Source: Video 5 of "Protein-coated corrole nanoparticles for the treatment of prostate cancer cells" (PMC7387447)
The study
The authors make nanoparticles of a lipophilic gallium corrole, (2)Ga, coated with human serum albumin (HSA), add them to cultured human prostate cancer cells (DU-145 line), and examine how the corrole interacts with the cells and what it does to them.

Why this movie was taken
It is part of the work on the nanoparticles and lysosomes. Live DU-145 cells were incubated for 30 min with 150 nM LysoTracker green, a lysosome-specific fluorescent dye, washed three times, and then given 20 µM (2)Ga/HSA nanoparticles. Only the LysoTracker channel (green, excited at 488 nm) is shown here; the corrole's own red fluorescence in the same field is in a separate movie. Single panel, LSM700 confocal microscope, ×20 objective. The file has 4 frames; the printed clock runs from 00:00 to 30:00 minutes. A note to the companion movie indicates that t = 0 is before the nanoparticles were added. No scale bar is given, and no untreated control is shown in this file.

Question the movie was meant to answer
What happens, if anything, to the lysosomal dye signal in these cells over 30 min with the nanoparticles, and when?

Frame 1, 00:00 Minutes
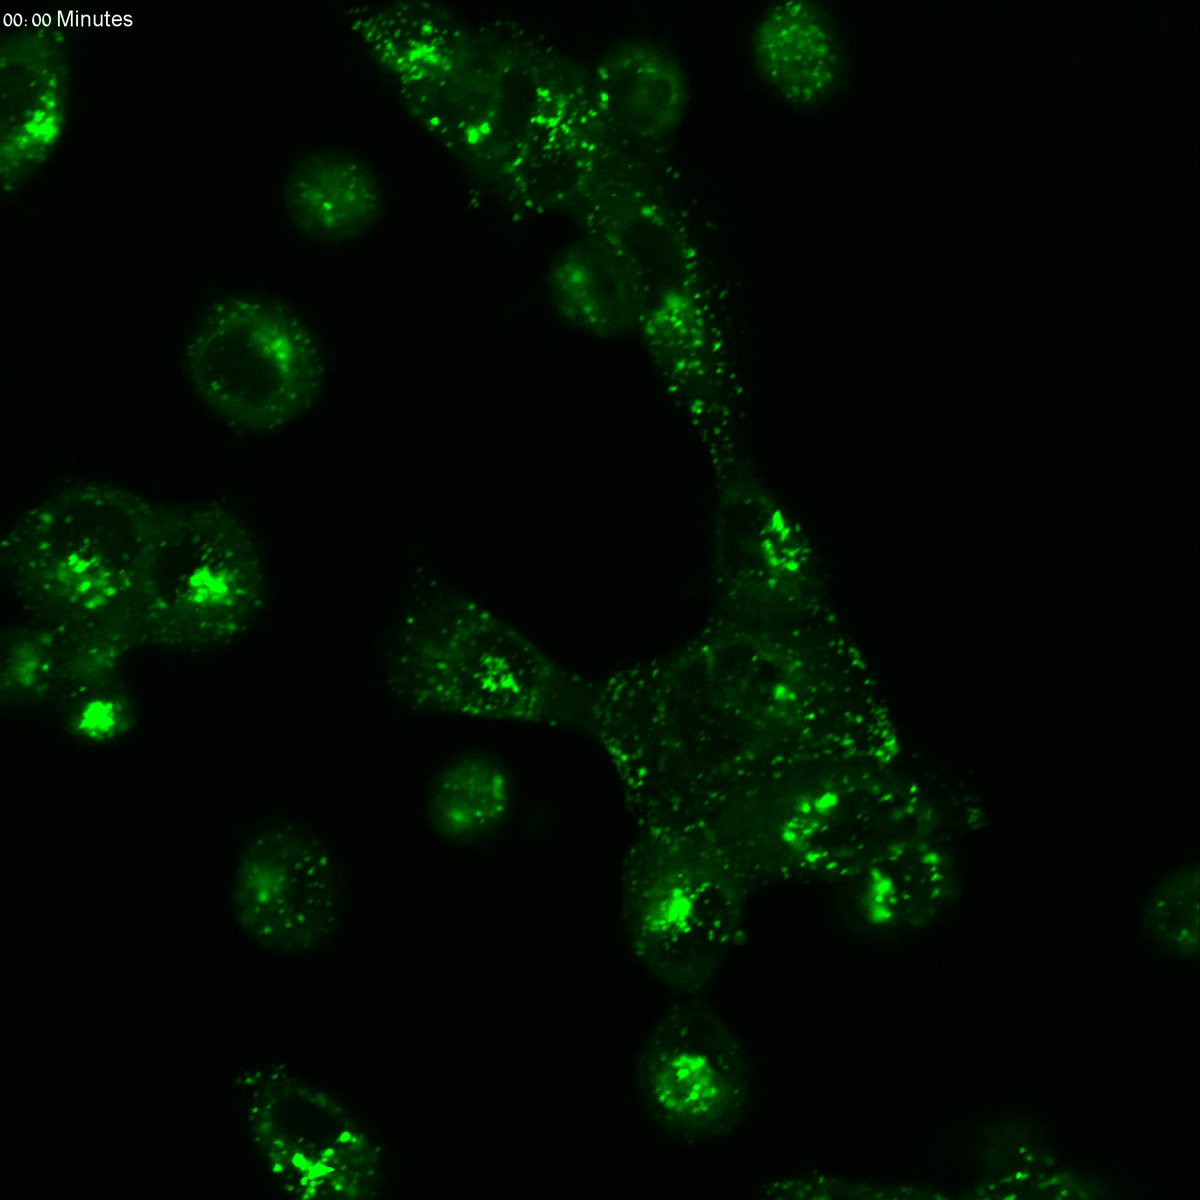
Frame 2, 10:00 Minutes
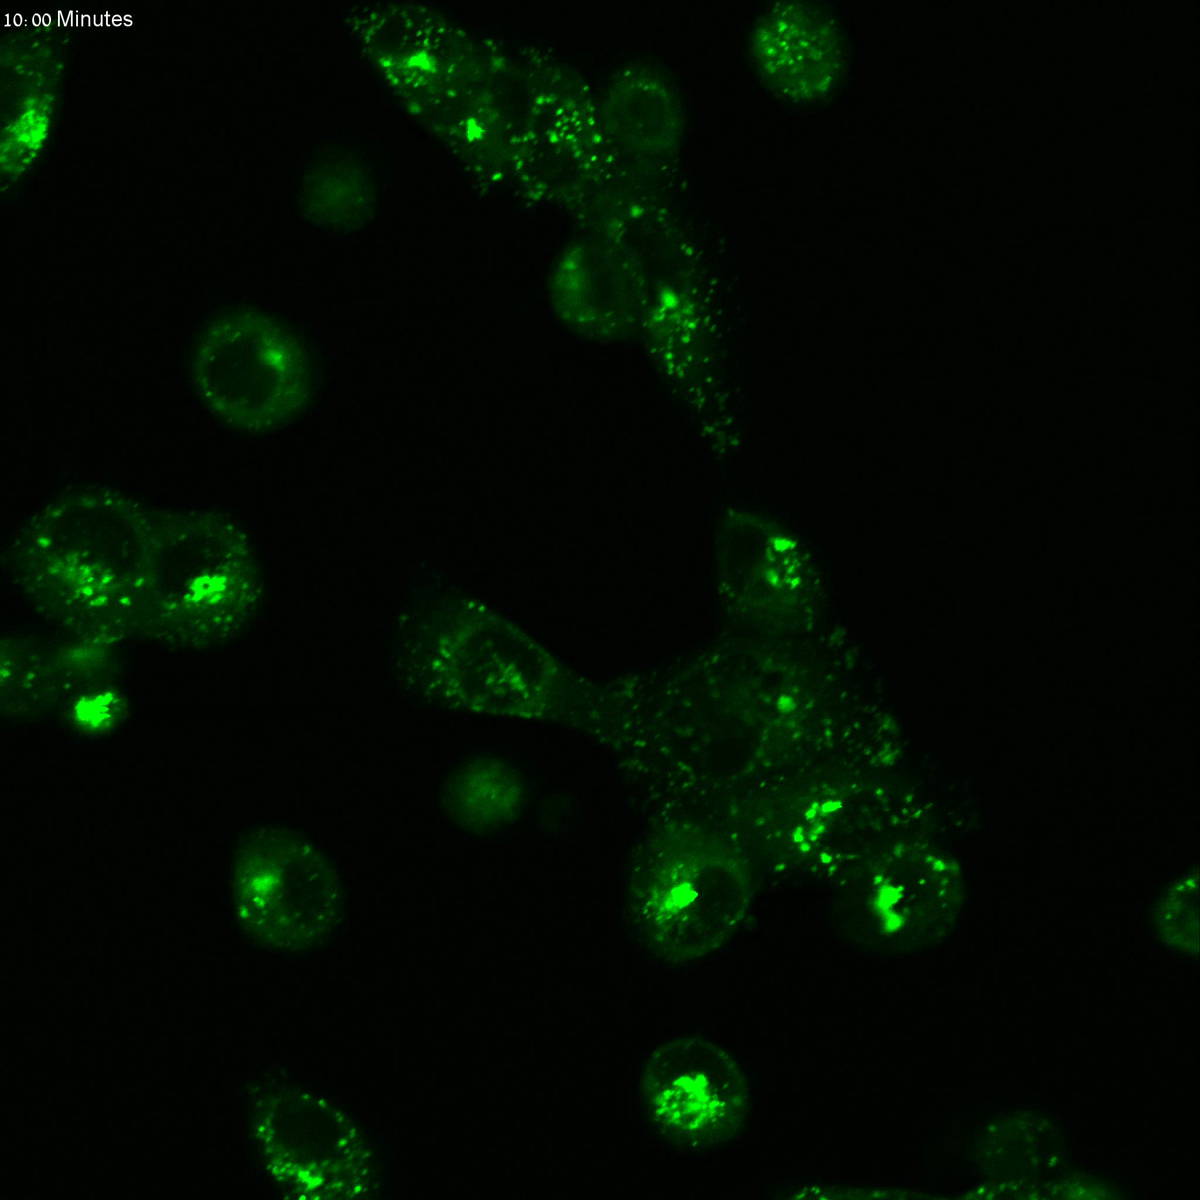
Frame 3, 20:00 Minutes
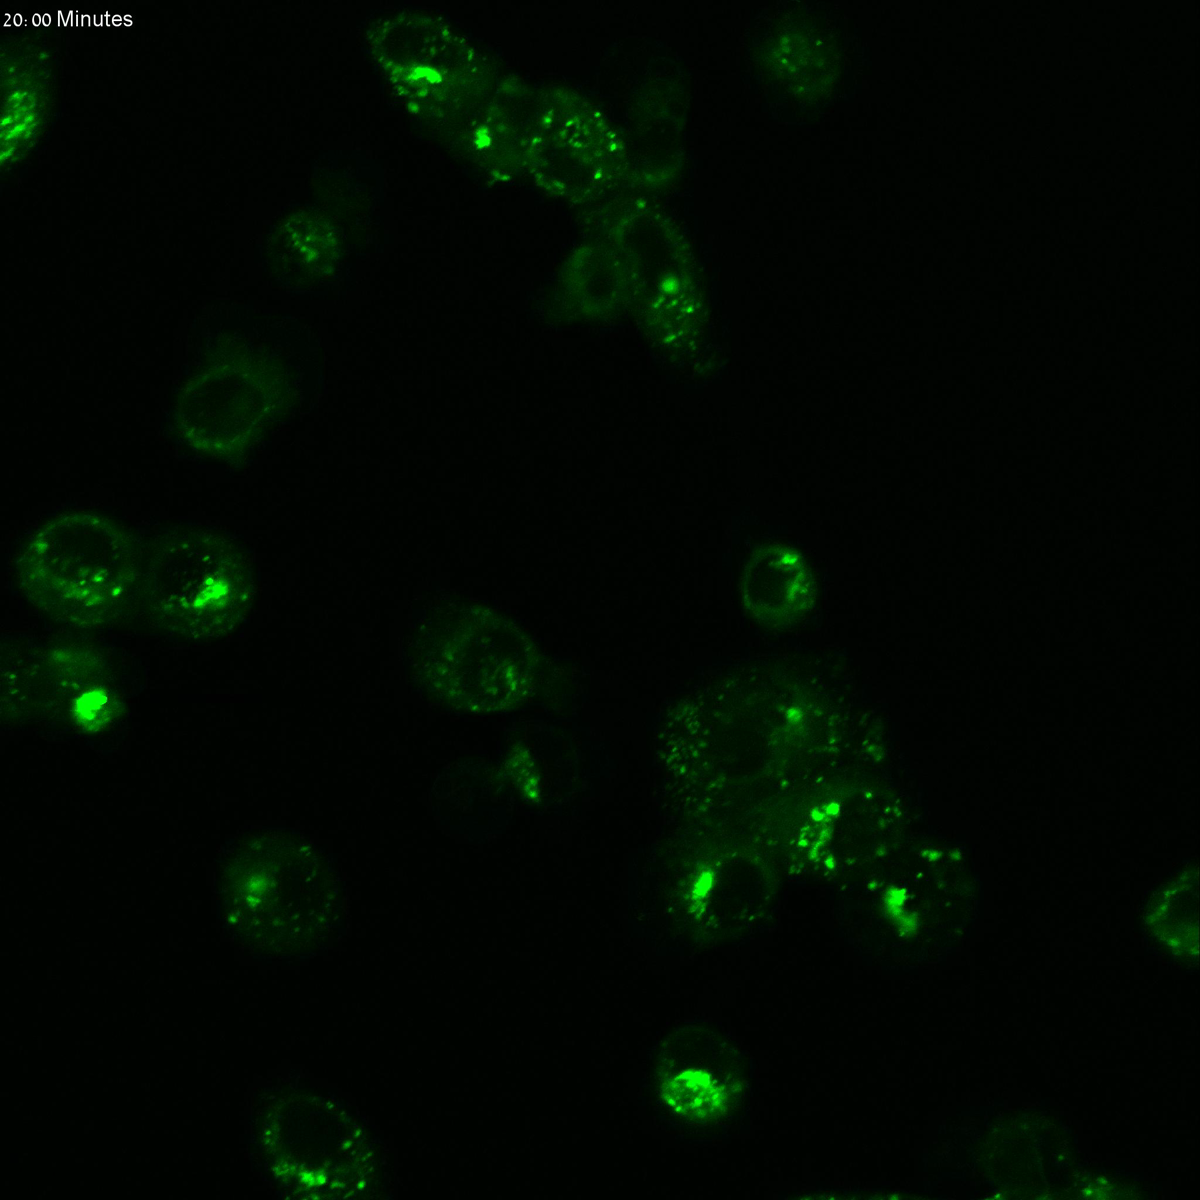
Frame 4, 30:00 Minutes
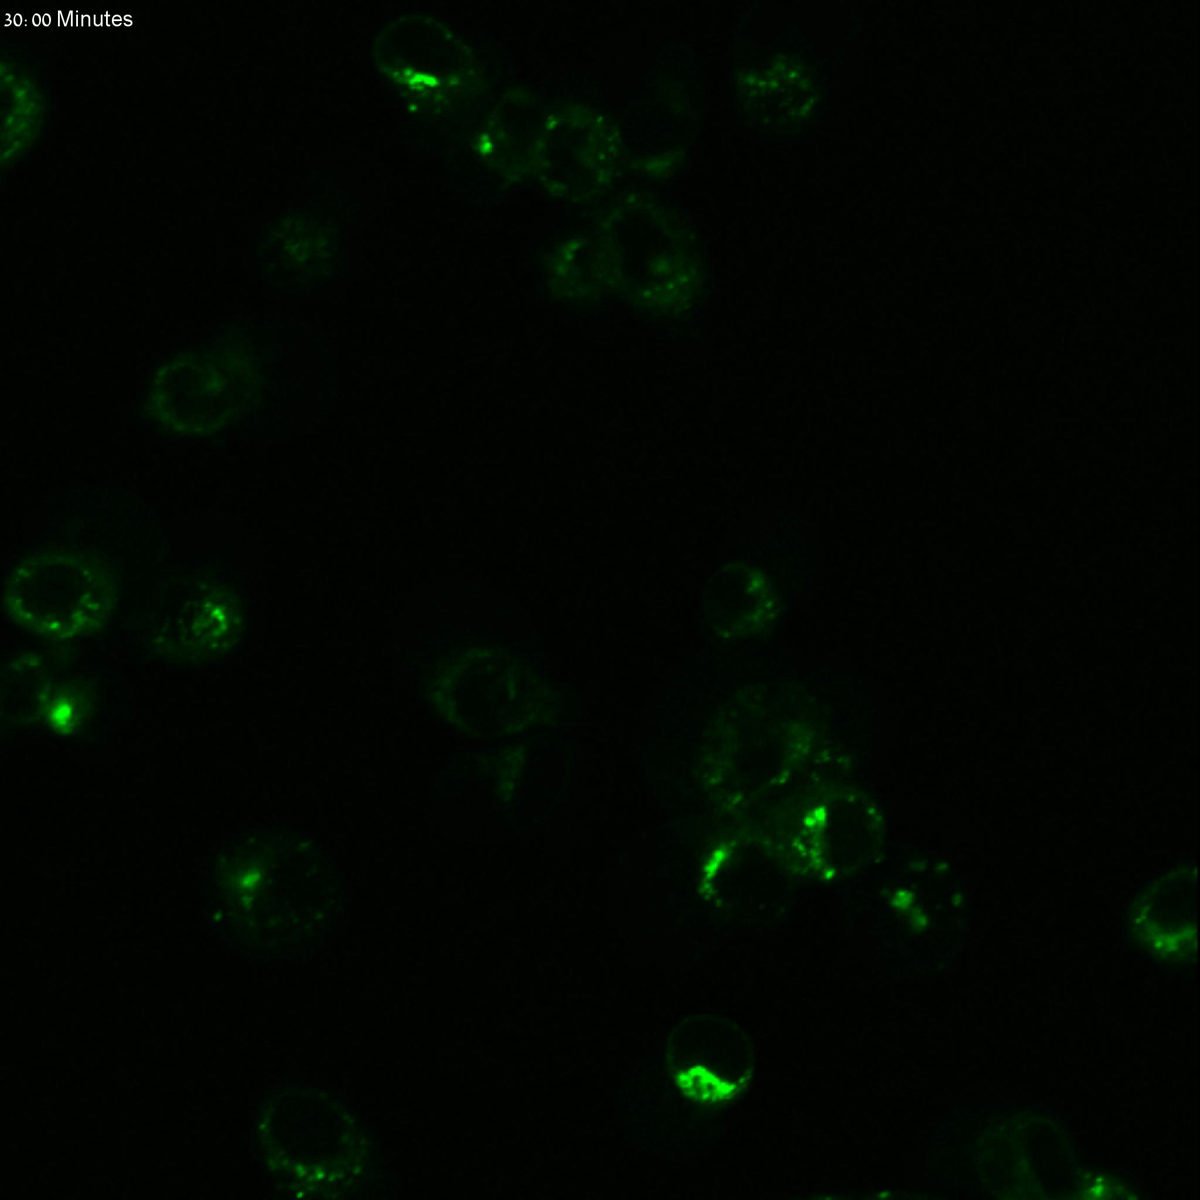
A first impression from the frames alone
LysoTracker loss starts slowly and then accelerates, with no visible rise of dye in the cytosol. Measured total signal falls about 9%, then 33%, then 53% over the three intervals, and the cytoplasmic haze falls along with the puncta. Simple washout of a trapped weak base, or equal bleaching per image, would remove a roughly constant fraction each time. The lag fits a process that builds after the nanoparticles arrive, such as pump failure, membrane leak or growing quenching by corrole. Released dye may escape the cell, dim at neutral pH or bind albumin in the medium. Cells rising off the substrate could mimic part of the acceleration.

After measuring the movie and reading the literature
Lysosome dye fades late, after the drug arrives
In one filmed field of prostate cancer cells given corrole nanoparticles, the lysosome dye dropped only about a tenth in the first ten minutes, then by about a third and then by half. The paper's text says it dims dramatically within ten minutes, and the cause of the delay is untested.

The cause is untested: there is no untreated LysoTracker control, no z-stack and no run with fewer laser scans. The loss itself is real in this one field. Background-subtracted LysoTracker falls 9%, 31% and 50% over three ten-minute intervals, and capping bright pixels or shifting the background hardly changes this. In 15 hand-drawn cells or clusters the median losses are 10, 33 and 52%; 11 of 15 lose a larger fraction each time. Haze between puncta does not rise (18.1, 18.0, 14.0, 8.4), though a brief release between frames could be missed.

The wording needs narrowing. In absolute terms the falls are 9, 28 and 31% of the start: a lag, then a nearly straight decline. The lag is not uniform: 5 of 15 boxes brighten at 10 min while one loses 56%, and one brightens throughout.

What accompanies the fall is seen: cells retract, round up and carry large dim balloons by 20-30 min (not counted). Red corrole signal reaches 1.8-fold by 10 min and spreads from spots to a cytoplasmic ring. Red comes early and green loss late in 9 of 15 boxes; 6 do not fit, and box K loses 74% of its dye with no net red gain. Another field on the same microscope also rounds and balloons. Calcium rises by about 3 min in 2 of 2 nanoparticle movies and 0 of 1 HSA movie.

I infer, at about 0.5, that dye retention fails as injured cells move toward necrosis. LysoTracker cannot say whether the pump stops, the membrane leaks or lysosomes burst. Shape change is a strong rival: 13 of 15 footprints shrink, and those are the boxes with the greatest loss. Light is another: the first scan precedes the corrole, so only later intervals follow illumination of loaded cells. Quenching is disfavoured, since green stays brighter where red is high. Washout or equal bleaching alone would give a constant fraction.

The paper reports LTG loss and lysosomal disruption, calling it dramatic within 10 min. Its Fig 5a, another field, looks that way with little blebbing, which counts against both the delay as a rule and a link to ballooning. Video 5 shows only 9%. No LTG time course or untreated control was found. Dye loss on lysosomal damage, sometimes slow, is well known. What remains is an unreported delay in one movie that disagrees with the text.

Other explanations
1. Geometry or focus, about 0.2 as main driver. The footprint above 10 levels shrinks in 13 of 15 boxes by 30 min, and those 13 lose 40-86% of green; the two that do not shrink (Z, W) change by +46% and -28%. This association favours the rival, although the threshold uses the same signals and is partly circular. Five boxes brighten at 10 min, as rounding into the plane would do. Against: total red rises as green falls, and green sharpness does not drop (0.253, 0.244, 0.270, 0.287). Untested: z-stack.
2. Light acting on corrole, about 0.2 as main driver. Frame 1 precedes the corrole, so only intervals 2-3 follow scans (405 nm 10%, 488 nm 3%) of loaded cells; this alone predicts a lag. The paper says excitation speeds ROS. Against: Fig 5a has strong loss at 10 min, with the only described earlier image taken before corrole; calcium rises and blebs form in a movie without stated corrole excitation. Untested: fewer scans.
3. Corrole quenching, about 0.05. Against: green is brighter where red is high (101 vs 34, 74 vs 24, 36 vs 10); the least green loss coincides with the largest red gain; box K loses dye without red gain. Bleed-through and colocalisation weaken these tests.
4. Bleaching or washout alone, below 0.05: they predict a constant fraction, not 9/31/50%. They may supply part of every interval; no control exists to measure it.

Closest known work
Nearest: PMC7387447 (source, opened): same loss, same broad explanation (lysosomal permeabilization with necrosis). Left as new: only the delay in this one movie, and its mismatch with the 10-min statement.
PMC6381154 (same group, passages opened): (2)Ga in DU-145 locates to ER and lysosomes, with LTG staining after 24 h at 10 uM; no time-lapse of loss.
PMC10459729 (passages opened): LysoTracker loss as a readout of lysosomal permeabilization; LLOMe acts within 1-5 min, indirect agents take up to 2 h of recording, so delayed loss is itself not new; 488 nm light on an LSM700 releases acridine orange; slight signal loss in unexposed controls.
PMC7254985 (passages opened): LTG fades with chloroquine and fixation, and bleaches to 18% after 80 s at full laser power.
PMC10189857 (passages opened): photosensitizer plus light abolishes lysosomal acridine orange signal; precedent for the light rival.
PMC4910050 (search abstract only): reduced LTG with proton and cathepsin release in hepatocytes.

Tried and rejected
Watershed single-cell tracking mis-split touching cells at 30 min (M3, M4, N1, N3, N5, Y have impossible areas); I rely on whole-field values and boxes. It nevertheless gave similar medians (9, 33, 55%). Its red-green correlations were not significant (p 0.08-0.17). Sharpness: green shows no defocus; red falls 0.645 to 0.243 as its pattern becomes diffuse, so it cannot settle focus. Spliced or repeated frames: none seen. Background falls 3.81 to 3.30, too little to explain the loss, and shows no dye released into the medium. The corrole-excited calcium movie rises sooner (by frame 3) than the unexcited one (frames 5-7), which is in line with the light rival, but it is Fluo-8 and one field each. The HSA control of the ROS phototoxicity assay could not be viewed.

